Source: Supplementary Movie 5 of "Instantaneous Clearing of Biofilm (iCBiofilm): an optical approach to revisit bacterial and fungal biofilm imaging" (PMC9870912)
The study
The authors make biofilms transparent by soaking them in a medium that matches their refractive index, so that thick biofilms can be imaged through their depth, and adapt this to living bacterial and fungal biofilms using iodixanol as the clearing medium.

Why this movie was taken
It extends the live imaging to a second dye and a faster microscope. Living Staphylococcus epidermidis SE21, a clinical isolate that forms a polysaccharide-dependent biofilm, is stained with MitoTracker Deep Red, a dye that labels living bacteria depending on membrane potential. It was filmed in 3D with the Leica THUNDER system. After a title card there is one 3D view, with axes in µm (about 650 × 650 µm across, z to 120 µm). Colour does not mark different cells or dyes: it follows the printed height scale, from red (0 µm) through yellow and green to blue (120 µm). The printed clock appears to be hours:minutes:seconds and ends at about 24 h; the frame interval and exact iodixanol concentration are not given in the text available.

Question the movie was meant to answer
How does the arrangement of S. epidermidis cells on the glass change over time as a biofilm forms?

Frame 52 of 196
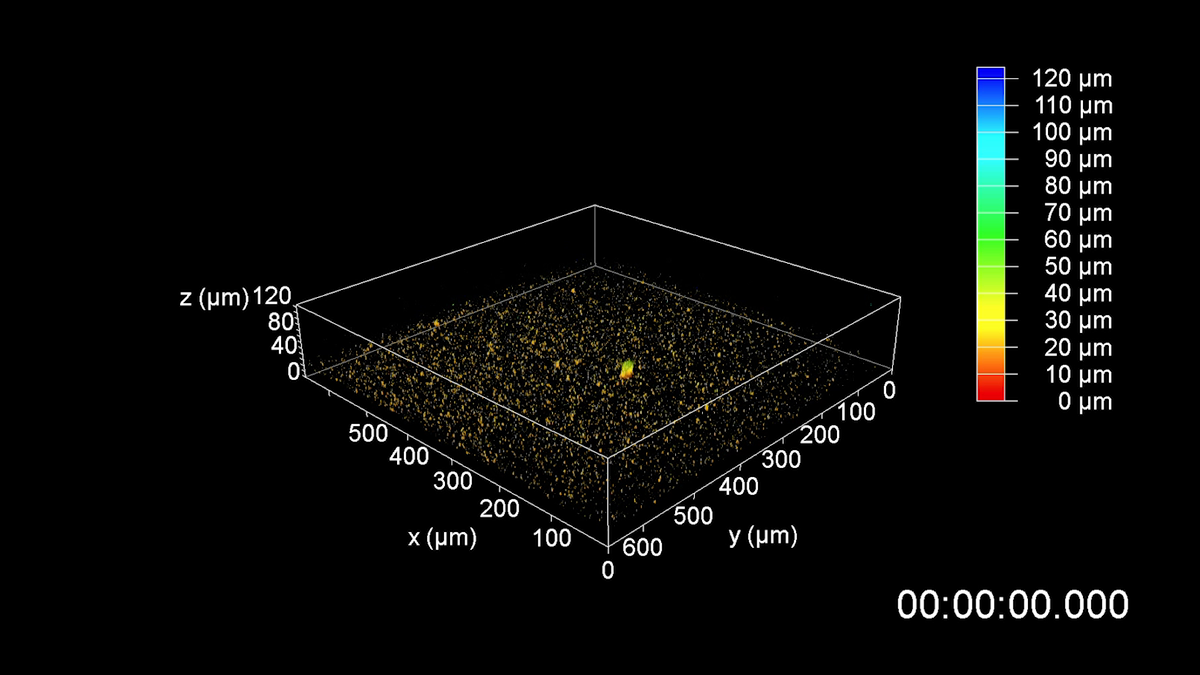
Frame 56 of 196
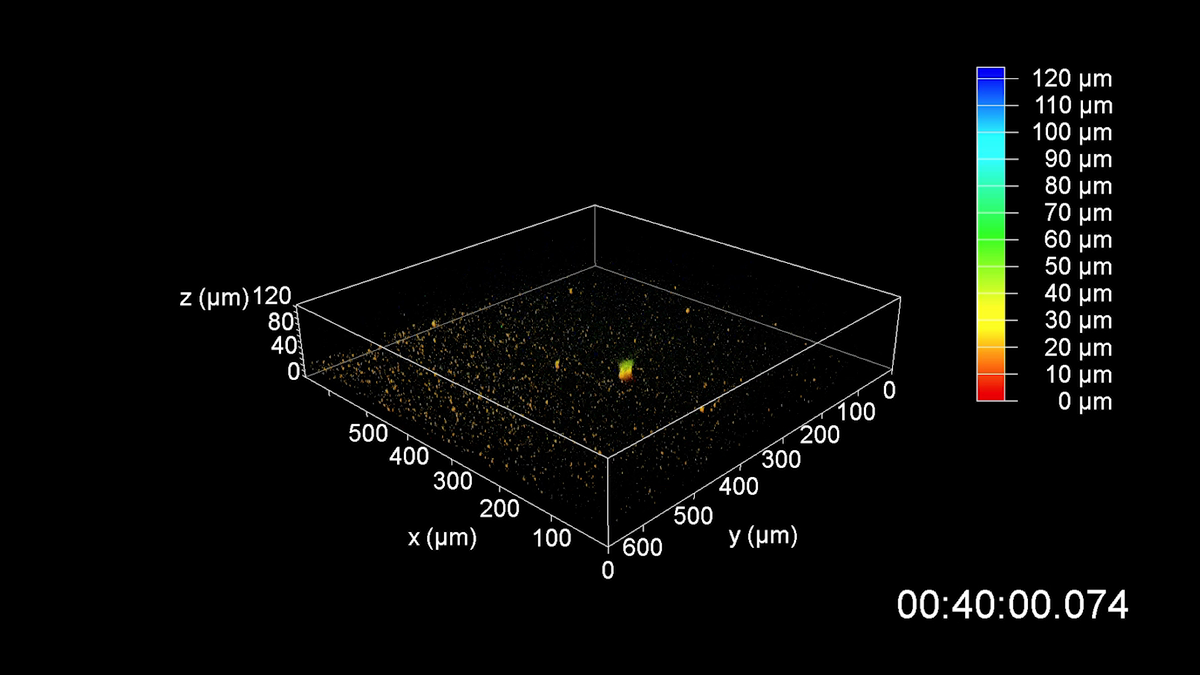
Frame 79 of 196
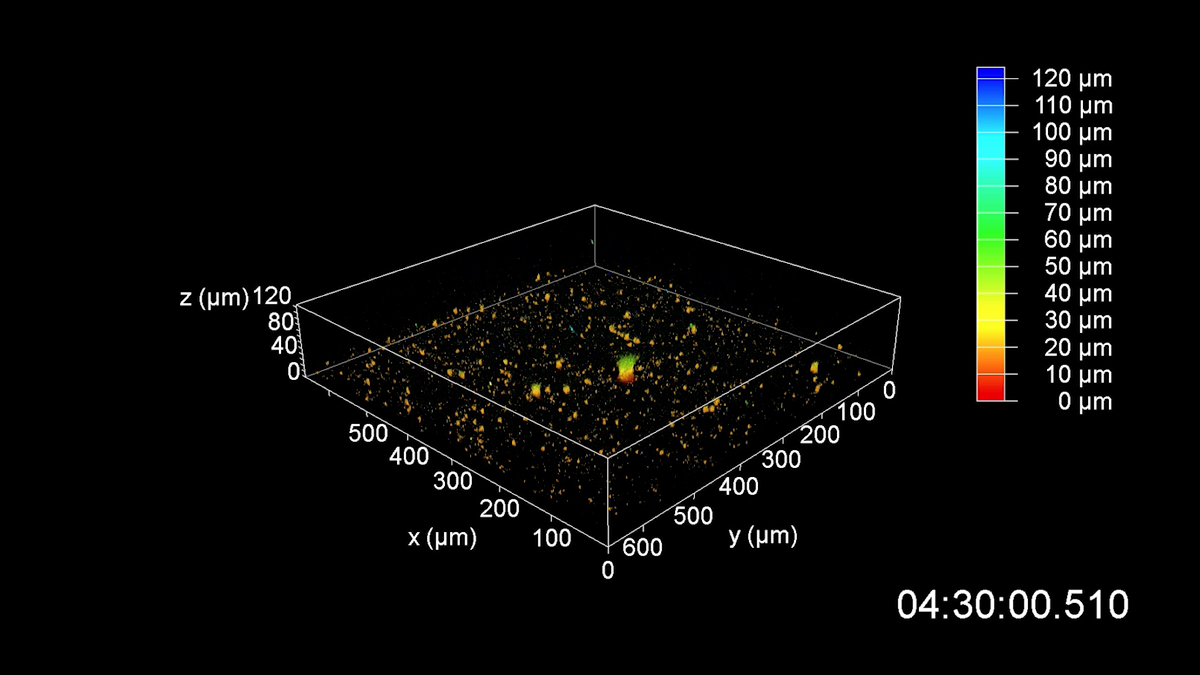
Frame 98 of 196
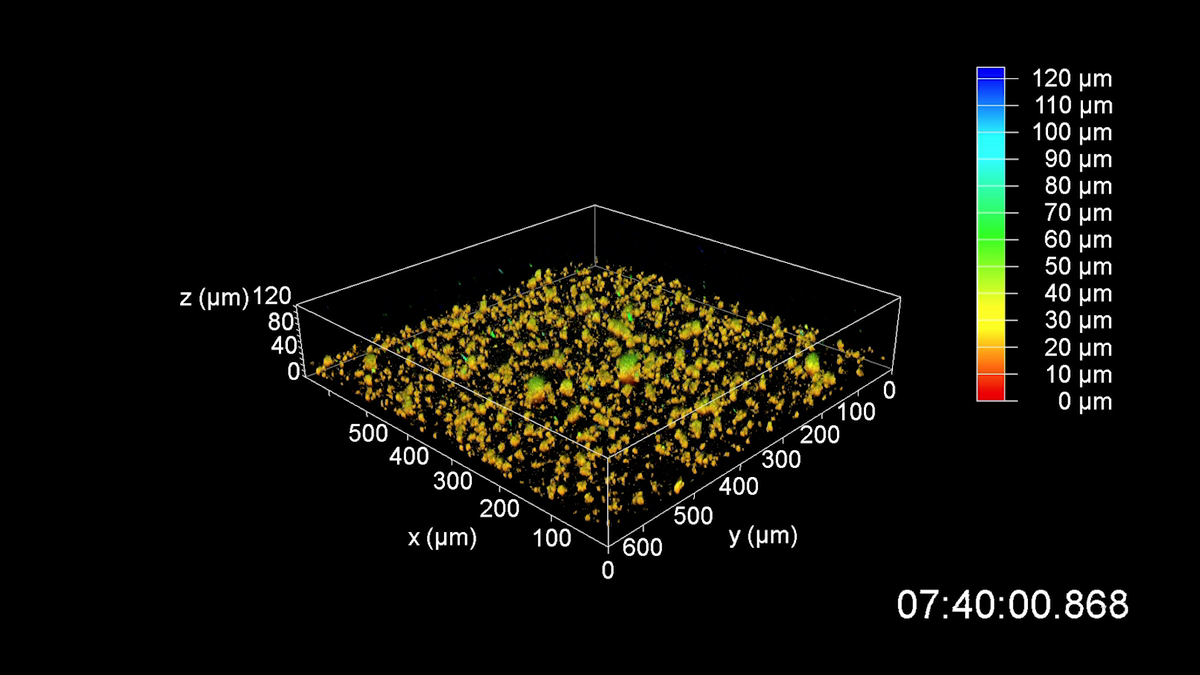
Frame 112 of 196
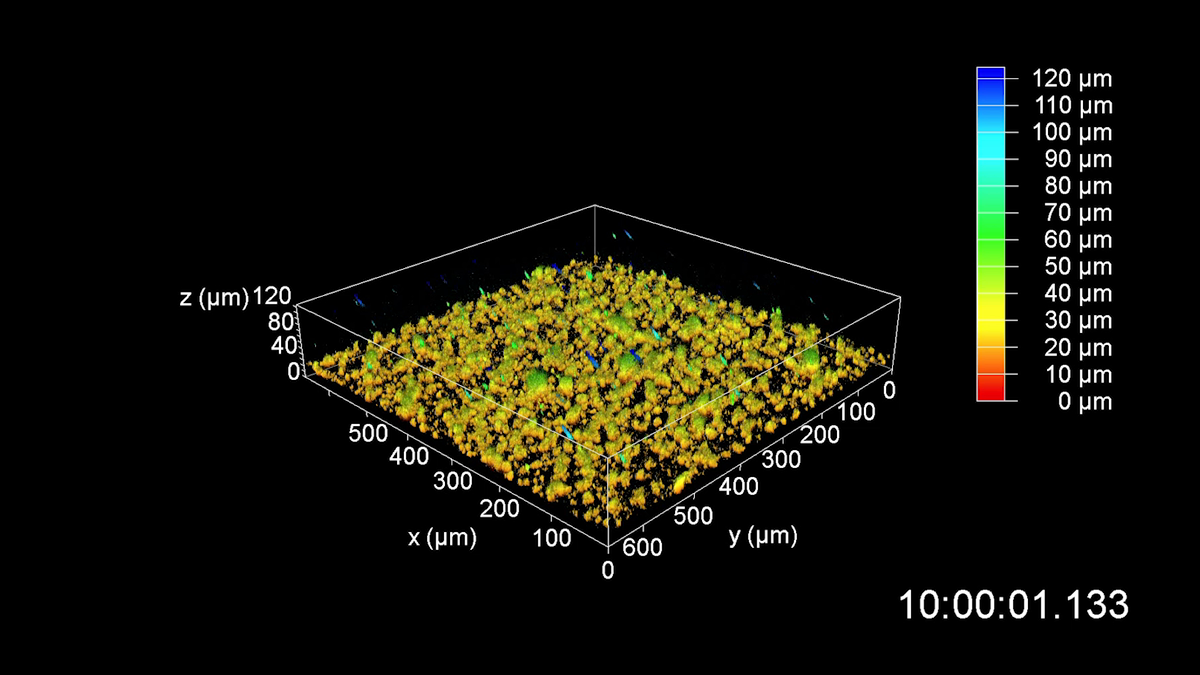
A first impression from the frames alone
The oldest, largest aggregate nearly stops rising while a smaller, later-settled clump overtakes it. Seen: the central aggregate dominates the relief until about 7 h and then barely gains height. The later clump and the surrounding layer keep rising, and by 13-18 h the later clump stands slightly higher. Established: interiors of large aggregates are often nutrient- or oxygen-limited, but raised tops usually have good access. Inference: large aggregates may have a set-point height from shedding, matrix-rich dormancy or the history of inoculum cells. Size alone does not explain it, because the younger clump passes the same height. Blur along z inflates the early height of a bright object, so part of the stasis could be optical.

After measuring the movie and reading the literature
Old bacterial clump stalls, younger clump briefly overtakes
In one filmed field of Staphylococcus epidermidis, the large clump present at the start gained almost no height for about seven hours, and one clump that landed at two hours passed it by 4-5 µm before stalling too, so that the gap closed by the end; the authors already report that early clumps mostly do not expand.

The overtaking rests on one pair of clumps in one movie and is gone before the movie ends. The tests that would settle its cause (deconvolved stacks, many clumps sorted by arrival, a growth reporter) cannot be run here.

Staphylococcus epidermidis SE21 starts as single cells plus one conspicuous clump; a second lands about 150 µm away at 2 h. I turned colour into height with the printed bar and checked it against the projected box; they agree.

On the display, the old clump's top stays at 49-50 µm from 2 to almost 9 h. The younger clump climbs from 28 to about 60 µm by 12.7 h, passing the old one near 9 h and leading by about 4-5 µm from 12 to 21 h. It then stalls at 60-62 µm itself, the old clump reaches about 60, and the lead vanishes. After 8 h the two gain nearly the same height. Part of the old clump's gain arrives abruptly on its flanks, at about 13.5, 15 and 21 h, which looks like landing or merging. Two other mounds as tall at 7.7 h also kept rising.

The early height is overstated. The old clump is drawn 12-15 µm below the cells on the glass, which can only be axial smear. If the smear above is similar, an inference, both tops were about level by 7 h.

Other movies give limited help. With thioflavin (Movie 3), 8 of the 8 strongest starting clusters lose contrast as the layer thickens, showing submergence rather than proving no growth. In unstained Movie 4 the single clump enlarges early and keeps near pace with the layer overall; only later does it rise about half as much. One S. aureus MR23 clump region grows from 26 to 43-44 µm, then also levels off. None has a later-landing clump to compare.

The paper already describes proliferation beside microcolonies rather than expansion of pre-existing ones for Movies 3-5, and contrasts MR23. Fig. 2f and Supplementary Fig. 6 show this. What remains new is a height curve for one old and one later clump.

Pseudomonas work found that tall aggregates gain when competition is high. This one clump does not pull ahead, but species, flow and time scale differ and biomass was not measured. A set-point or dormancy is not excluded and not supported over landing, blur, supply limits or scatter. Observation partly confirmed; mechanism undecided; main biological point already in the source paper.

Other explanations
1. Optical inflation of the early central height (about 45% that it contributes materially; about 25% that it explains most of the stasis). For: 12-15 µm drawn below the glass. Against: smear and top are both nearly steady from 2 to 8 h; Movie 4 (confocal reflection) shows a slow late rise, though not early stasis. Needed test, deconvolved raw stacks: cannot be run.

2. Set-point or dormancy specific to old large aggregates (about 10%). For: flat for 7 h while 1 younger clump passes 49 µm. Against: that younger clump also plateaus only about 5 µm higher; the old one later reaches 60; other tall mounds keep rising. Needed test, many clumps by arrival time or a growth reporter: cannot be run.

3. Heights driven by landing and merging rather than division (about 35% as a major part). For: abrupt additions at the central clump, abrupt arrival of the later clump, early enlargement of the Movie 4 clump, and the authors' mention of planktonic accumulation. Against: the later clump's rise from 28 to 58 µm is fairly smooth.

4. Dye or display decay (under 10% for the overtaking). Field brightness falls about 154 to 129 from 17.7 to 23 h and both clumps dim alike, after the crossing.

5. Drift or hue error (under 5%): image rows and hue agree.

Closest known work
Nearest: source paper PMC9870912 (opened): same movie, same non-expansion of starting microcolonies, stated without measurement. Left as new: heights over time for 1 old and 1 later clump, and the temporary 4-5 µm lead.

PMC4807362, Kragh 2016 (opened, passages): P. aeruginosa aggregates versus single cells, simulation and flow cell. Disadvantage at low competition (poorly supplied interiors), advantage at high competition (raised tops). Same: seeding by aggregate plus single cells. Differs: here the one tall clump does not pull ahead of a crowded layer; species, flow and time scale differ, and biomass was not measured here.

PMC4774936, Melaugh 2016 (opened, passages): simulations; rounded aggregates win under strong competition because of height; shedding could remove that benefit. No old-versus-late comparison in the passages read.

PMC12247187 (opened, passages): vertical-growth model with a loss term across nine strains; a generic reason for height saturation, not individual clumps.

PMC12106844 (abstract only): vertical slowdown of E. coli colonies from nutrient gradients.

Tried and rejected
Plain ROI percentiles mixed the central clump with neighbours; replaced by apex windows. Field-median height rejected (flat yellow in the bar). The ten highest peaks are mostly floaters and were not used. The mound regression is kept only as weak support. Collapse of the old clump's centre, suggested by a C-shaped late relief, was checked and rejected: front-centre stays at 41-44 µm after 10.7 h and the C forms by additions. My first reading of Movie 4, as a label-free repeat of the stasis, was narrowed: its clump rises early and over the whole movie keeps near pace with the layer. In Movie 3, 25 peaks were detected but several weak ones give constant values from axis labels or edges, so only the 8 with starting contrast above 35 were counted. The MR23 region may include neighbours, and its height scale assumes the bar spans 0-84 µm.

